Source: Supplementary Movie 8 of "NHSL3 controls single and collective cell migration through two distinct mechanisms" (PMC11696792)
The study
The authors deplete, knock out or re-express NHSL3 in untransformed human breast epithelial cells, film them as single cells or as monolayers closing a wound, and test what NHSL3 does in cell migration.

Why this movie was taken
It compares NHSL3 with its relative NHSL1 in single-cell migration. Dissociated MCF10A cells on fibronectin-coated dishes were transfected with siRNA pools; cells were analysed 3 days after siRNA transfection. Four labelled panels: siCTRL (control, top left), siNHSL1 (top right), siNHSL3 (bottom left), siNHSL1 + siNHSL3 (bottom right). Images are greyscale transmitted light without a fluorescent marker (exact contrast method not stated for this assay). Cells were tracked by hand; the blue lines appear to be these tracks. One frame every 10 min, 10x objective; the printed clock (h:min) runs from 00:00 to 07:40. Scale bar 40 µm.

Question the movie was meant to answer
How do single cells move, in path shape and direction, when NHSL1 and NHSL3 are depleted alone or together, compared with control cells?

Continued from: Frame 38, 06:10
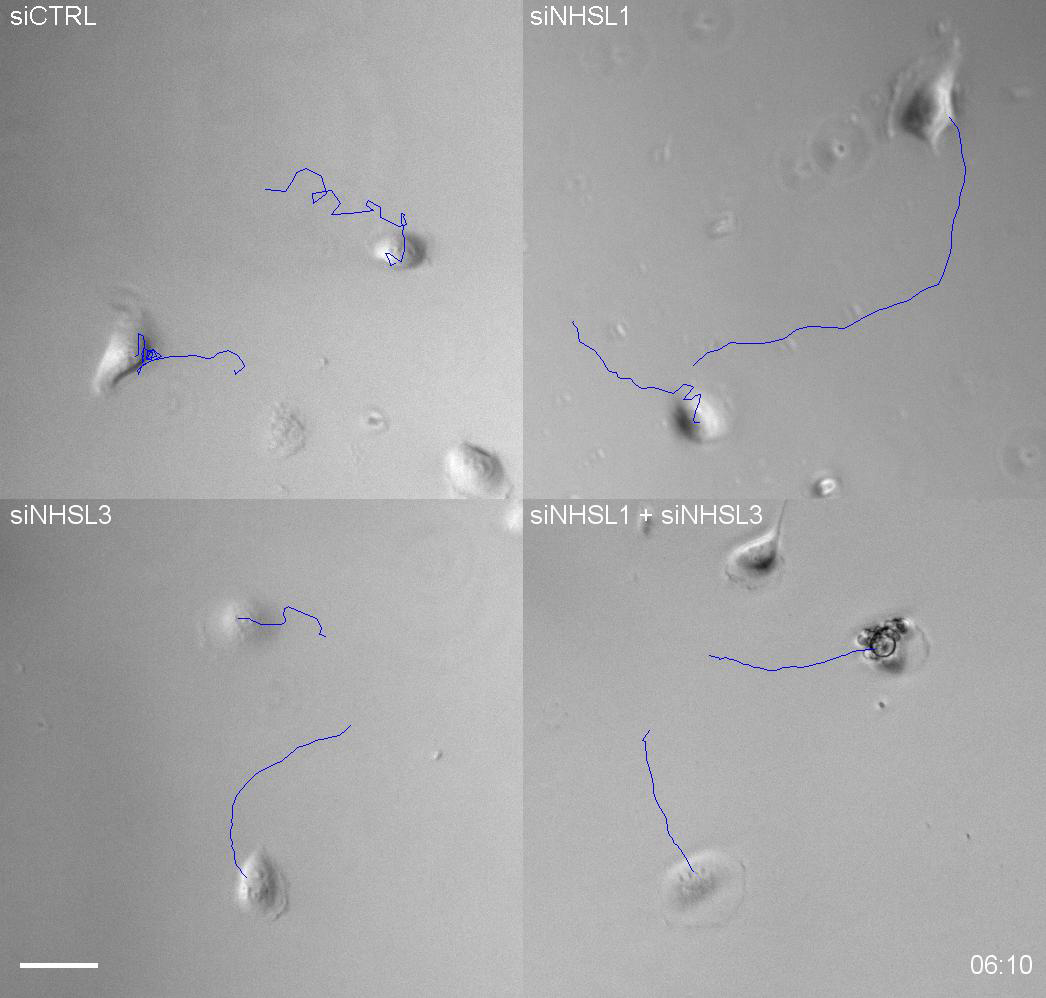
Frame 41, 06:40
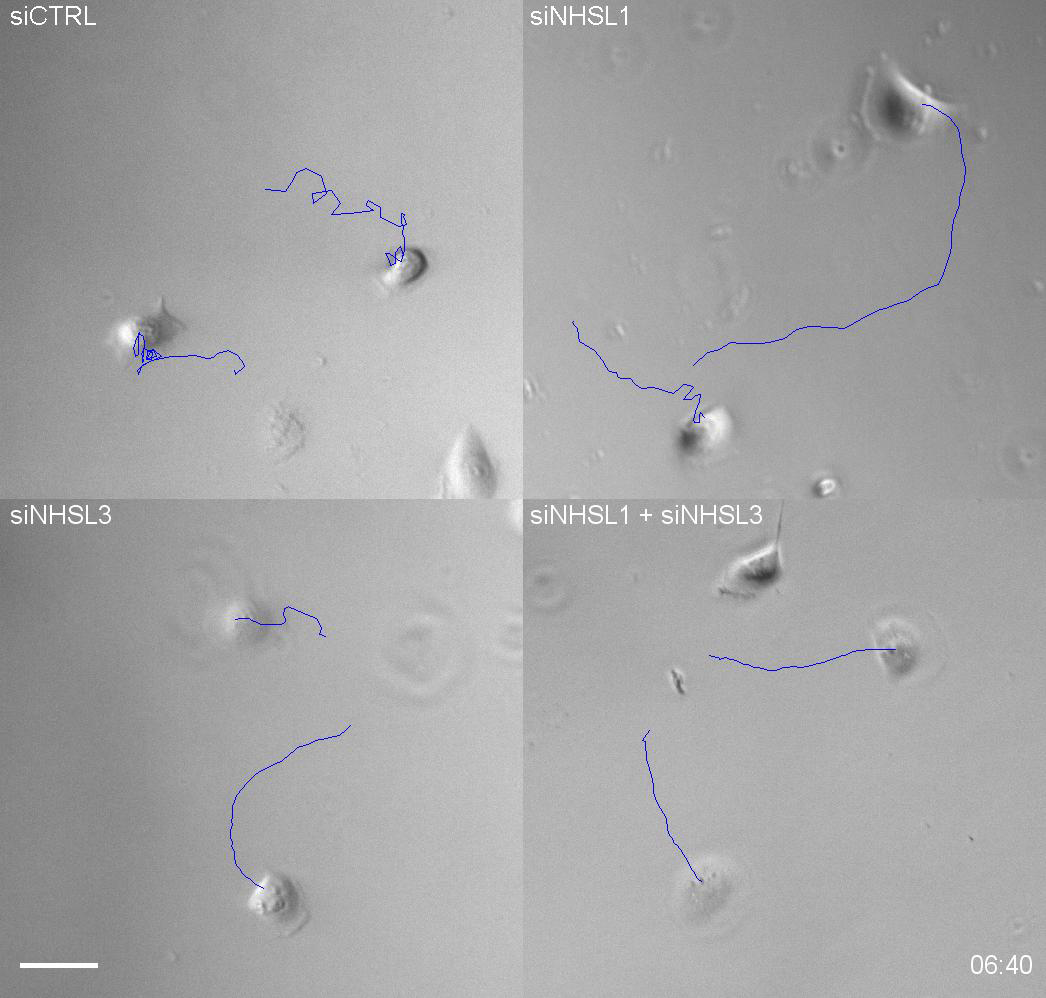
The fast NHSL1-depleted cell has settled the contest between its two fronts: the flank margin won. Its ruffled extension along the old heading shortened and was gone by 06:40, while the flank margin spread into a broad lamella and the opposite side drew out into a tail. The tracked point followed by about 15 µm, turning nearly at right angles, so protrusion and rear contraction probably realigned around the new front. Its neighbour stayed compact and hooked back by about 3 µm.

The controls kept resetting. The lower cell withdrew its long process within 10 min, ruffled, then stretched out differently beside its knot; the upper one gained only about 4 µm.

One NHSL3-depleted cell continued its smooth curve for about 11 µm behind a crescent lamella; the other moved about 2 µm. The doubly depleted cells held direction for about 12 and 7 µm. The dark bodies had left the faster one by 06:20, revealing an intact, spread cell, so they were debris rather than death blebs. Their untracked neighbour remains tethered by a thin strand.

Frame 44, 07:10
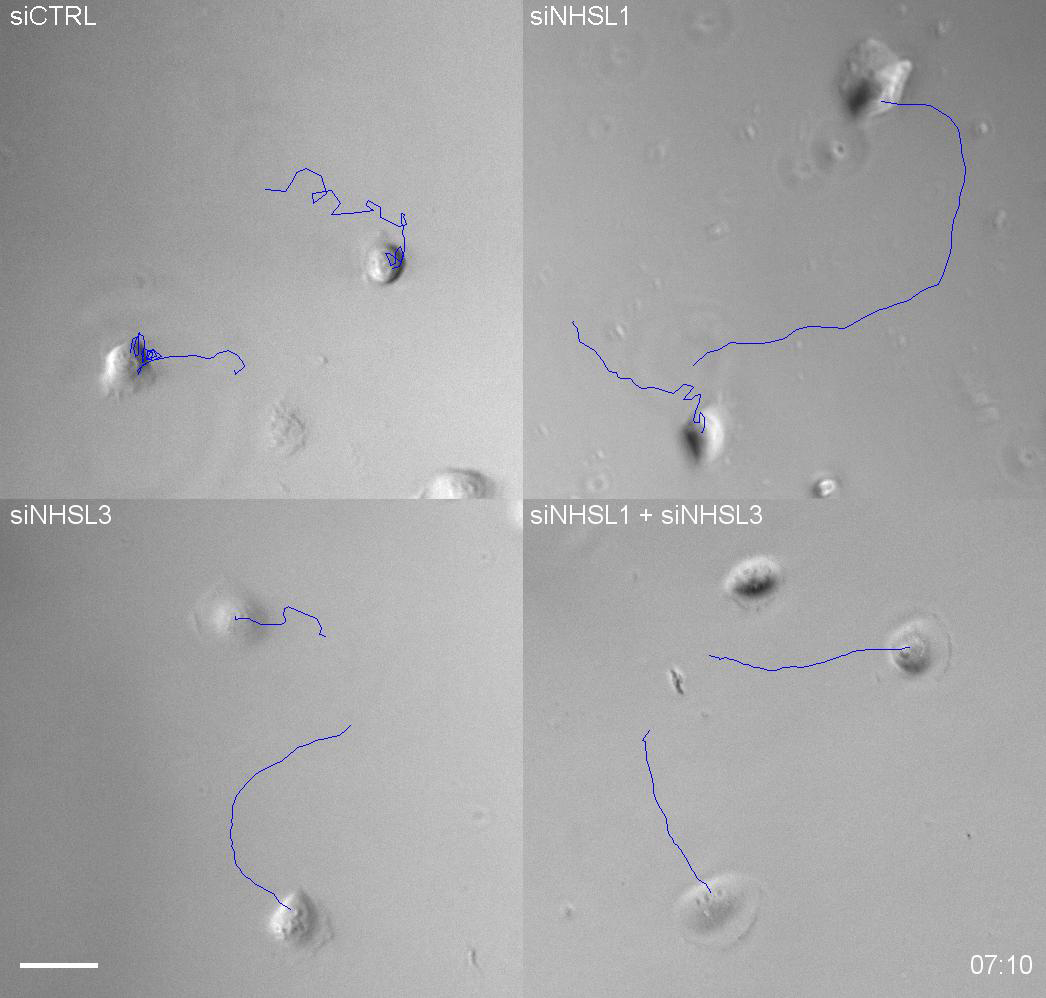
The fast NHSL1-depleted cell has completed its turn by releasing its old rear. Its tail was pulled in by 06:50, leaving a spindle lying across the new heading; the body then tilted and, by 07:10, spread a textured lamella ahead and to one flank. The body advanced about 17 µm, much of it while the rear was being retracted, and the wide lamella appeared afterwards, so in this step renewed protrusion probably followed rear contraction. Its neighbour gained only about 6 µm.

The control cells reset again. The lower one lost its pointed process by 06:50, then ruffled on the opposite flank and swung its body about 20 µm that way, back across its knot. The upper one rounded up.

The persistent NHSL3-depleted cell moved on by roughly 12–18 µm on a straighter course; the other stalled. Both doubly depleted cells held direction for about 7 µm behind smooth lamellae. Their untracked neighbour lost its strand between 06:50 and 07:00 and compacted: the tether broke or was withdrawn, but whether this separated two joined cells cannot be seen.

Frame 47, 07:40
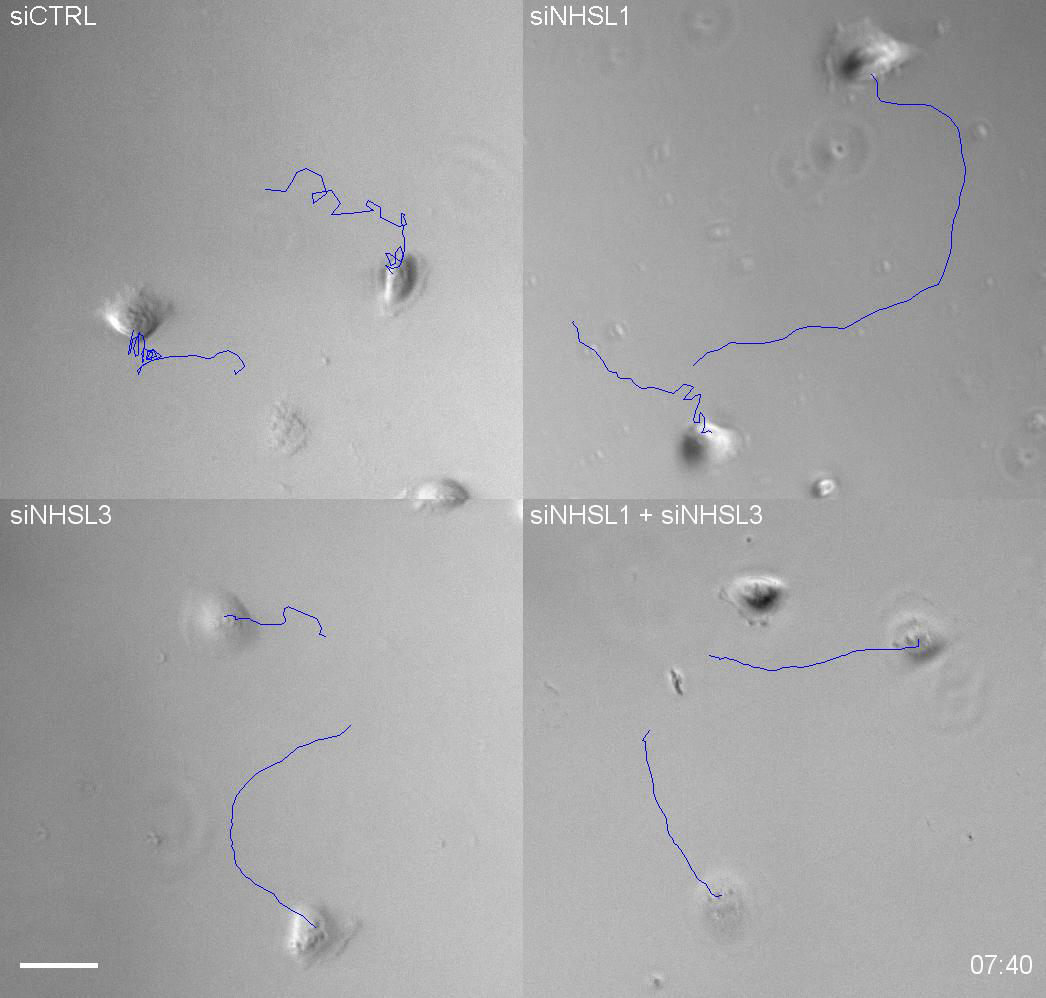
The fast NHSL1-depleted cell has turned nearly at right angles again: its body compacted broadside by 07:20, then moved off on the new heading and spread ruffled margins on both flanks, its track advancing about 14 µm. Its neighbour gained only about 4 µm.

The lower control cell drew out a taper by 07:20, then by 07:30 hauled its body back across its knot, ending the last interval's shift. Its body has now reached this side at about 05:20, 06:30 and 07:40, so its polarity swings with a rhythm of roughly 70 min. The upper one elongated and put a thin margin on its opposite side.

The persistent NHSL3-depleted cell held course for about 15 µm, the other about 5 µm. The doubly depleted cells moved about 6 µm each, with small kinks that interrupt their steadiness.

Over the whole movie, control paths tangle, doubly depleted paths are nearly straight though slow, and one cell per single depletion followed a long smooth arc. Both relatives may therefore normally favour relocation of the front, perhaps through WAVE–Arp2/3, but two tracked cells per condition cannot establish this.

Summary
Each isolated MCF10A cell crawls by pushing out a lamellipodium, probably built by Rac–WAVE–Arp2/3, while myosin and adhesion release bring up the rear. Its path depends on how long one front stays dominant. Control cells kept relocating their front: the upper one had crossed its own path by 01:40, and the lower one ran straight until about 02:20, then stayed knotted in place, first circling in one sense about every 40 min until 04:30, later swinging to and fro about every 70 min. One NHSL1-depleted cell travelled fast behind one ruffled lamella, turned sharply around 03:30–03:50 without losing it, switched fronts around 06:10–06:40 and turned again after 07:20; its neighbour polarised briefly, then zigzagged from about 04:50. One NHSL3-depleted cell traced a smooth arc behind a crescent lamella; the other mostly crept. Both doubly depleted cells moved slowly but steadily behind smooth, thin lamellae, kinking only near the end. Protrusion and polarity thus survived every depletion; what differed was how often the front moved.

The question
The movie answers it partly. At 07:40, control tracks are tangled, ending about 79 and 56 µm from their starts. Both doubly depleted tracks are nearly straight, with net displacements of about 109 and 93 µm, over 90% of path length once tracking jitter is smoothed. Each single depletion gives one smooth, curved path (net about 177 µm for NHSL1, 105 µm for NHSL3) and one weaker or irregular path. Depletion thus goes with more directional migration, most consistently when both are lost, suggesting overlapping roles. Other movies of this paper agree for NHSL3: control cells hook and cross their paths, while NHSL3-depleted or knockout cells mostly leave smoother ones. For NHSL1, depletion was already known to raise persistence in single MCF10A cells (PMC10272187). Two tracked cells per condition, perhaps chosen as examples, cannot establish additivity, speed differences or knockdown efficiency.

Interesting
First, the lower control cell did not reset at random. Between about 02:40 and 04:30 its body turned the same way by close to 90° at almost every 10 min step, anticlockwise as displayed. Its front may circulate round the margin like an actin wave, and NHSL proteins could help such fronts move on. I am fairly sure of the circling, not of its cause, and it is one cell. The long persistent tracks here also curve mostly anticlockwise, but NHSL3-deficient cells in other movies of the paper curve both ways, so a shared handedness is unlikely. Test with faster imaging of Arp2/3 or WAVE at the margin in many control and depleted cells.

Second, doubly depleted cells are slow yet straight, whereas NHSL1 knockout raised speed and persistence together in melanoma cells (PMC8478917). Their smooth lamellae may be stable because they ruffle little. I am moderately sure of the pattern here, not its cause. Test with kymographs, WAVE and Arp2/3 imaging, and re-expression of each protein.

Third, an untracked doubly depleted neighbour stayed tethered from about 02:20 until the strand disappeared between 06:50 and 07:00. This could be delayed abscission, a sticky contact or a long tail. Confidence is low, because division was not seen and the far end had left the panel by about 05:00. Film from mitosis with tubulin, midbody and membrane markers, comparing tether lifetimes across conditions.

